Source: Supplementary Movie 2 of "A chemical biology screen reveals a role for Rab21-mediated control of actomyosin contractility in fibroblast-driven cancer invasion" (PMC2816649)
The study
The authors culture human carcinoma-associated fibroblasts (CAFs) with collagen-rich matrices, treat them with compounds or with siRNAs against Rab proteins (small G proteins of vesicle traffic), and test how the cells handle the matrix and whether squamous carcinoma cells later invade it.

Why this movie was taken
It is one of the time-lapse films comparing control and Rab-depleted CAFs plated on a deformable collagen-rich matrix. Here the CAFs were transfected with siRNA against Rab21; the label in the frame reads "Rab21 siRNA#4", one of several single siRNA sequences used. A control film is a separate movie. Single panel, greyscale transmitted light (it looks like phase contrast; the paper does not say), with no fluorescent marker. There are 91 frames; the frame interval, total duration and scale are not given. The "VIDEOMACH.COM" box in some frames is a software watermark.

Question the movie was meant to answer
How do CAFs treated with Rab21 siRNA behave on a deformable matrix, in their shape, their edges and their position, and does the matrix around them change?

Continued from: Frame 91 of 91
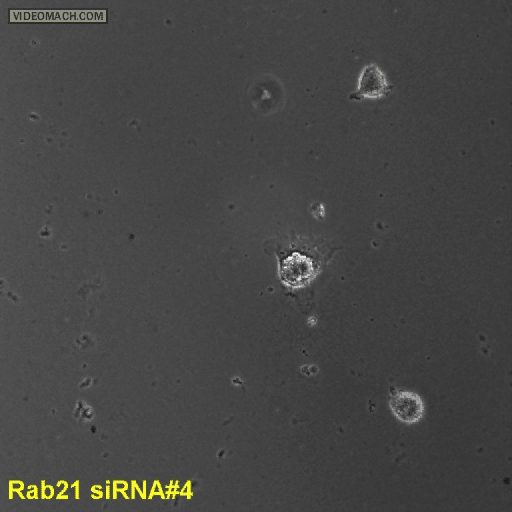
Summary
Fibroblasts normally couple actin protrusion through integrin adhesions to actomyosin pulling, so spreading also drags the matrix. In this movie the Rab21 siRNA-treated CAFs protruded throughout, but their bodies stayed tall. In the first four frames the central cell lost a small fringe and specks on that flank sprang outward, probably matrix recoil. Small projections then moved around the margins. By frame 24 the upper and central cells had dominant sides, but the upper cell's polarity kept reversing: it was pear-shaped at frames 24 and 43, put its front at the opposite pole by frame 67, and dismantled it by frame 91. The lower cell showed only brief spikes, knobs and lobes, then a new tapered protrusion at frame 91. The central cell built a fan by frame 42 and by frame 79 had a sheet with pointed corners. Its body moved roughly half its diameter toward that front. From about frame 26, specks ahead of the fan and off one flank crept toward this cell, the nearest by about a third of a body diameter, so it probably gripped and pulled locally. Times are frame numbers because no interval is given.

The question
The movie answers partly. The three treated CAFs remain rounded, keep active edges and move little: compare frames 1, 24, 43 and 91. The matrix does change, but only weakly and only visibly around the central cell; specks around the upper and lower cells show no clear inward shift. In the paper's separate control film the CAFs are already long and flat at the first frame, stay spread, and shift matrix specks together over wide areas. The contrast fits a loss of spreading and of broad matrix remodelling after Rab21 siRNA. It makes slow early spreading less likely, provided both films start equally long after plating, which is not stated. Three cells, one siRNA sequence and unknown knockdown still cannot prove that Rab21 loss is the cause. Fibres are not resolved, so small or deep deformation could be missed.

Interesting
The central cell keeps one front from about frame 33 while its neighbours keep changing or losing theirs, and it is the only one with visible pull. Residual Rab21 may differ between cells, or this cell may simply have attached better. The difference is clear; the cause is a guess. Single-cell Rab21 staining after imaging, with β1 integrin and paxillin, would test it.

The matrix responds when this cell's edge changes: specks move outward as the first fringe is lost and inward as the fan grows. I am fairly confident of the motion, because distant particles stay still and a speck far from any visible edge also moves. Once the fan reaches the nearest speck, rearward flow on the sheet could carry it too, and a bright cluster ahead never moves, perhaps because it only rests on the gel. Traction microscopy with embedded beads would settle this.

The central body becomes compact and scalloped behind its sheet at frame 91. Contraction may be strong but only partly transmitted to the matrix, or the body may be blebbing. I am moderately sure of the shape and unsure of the mechanism. A myosin inhibitor during bead tracking would separate these.

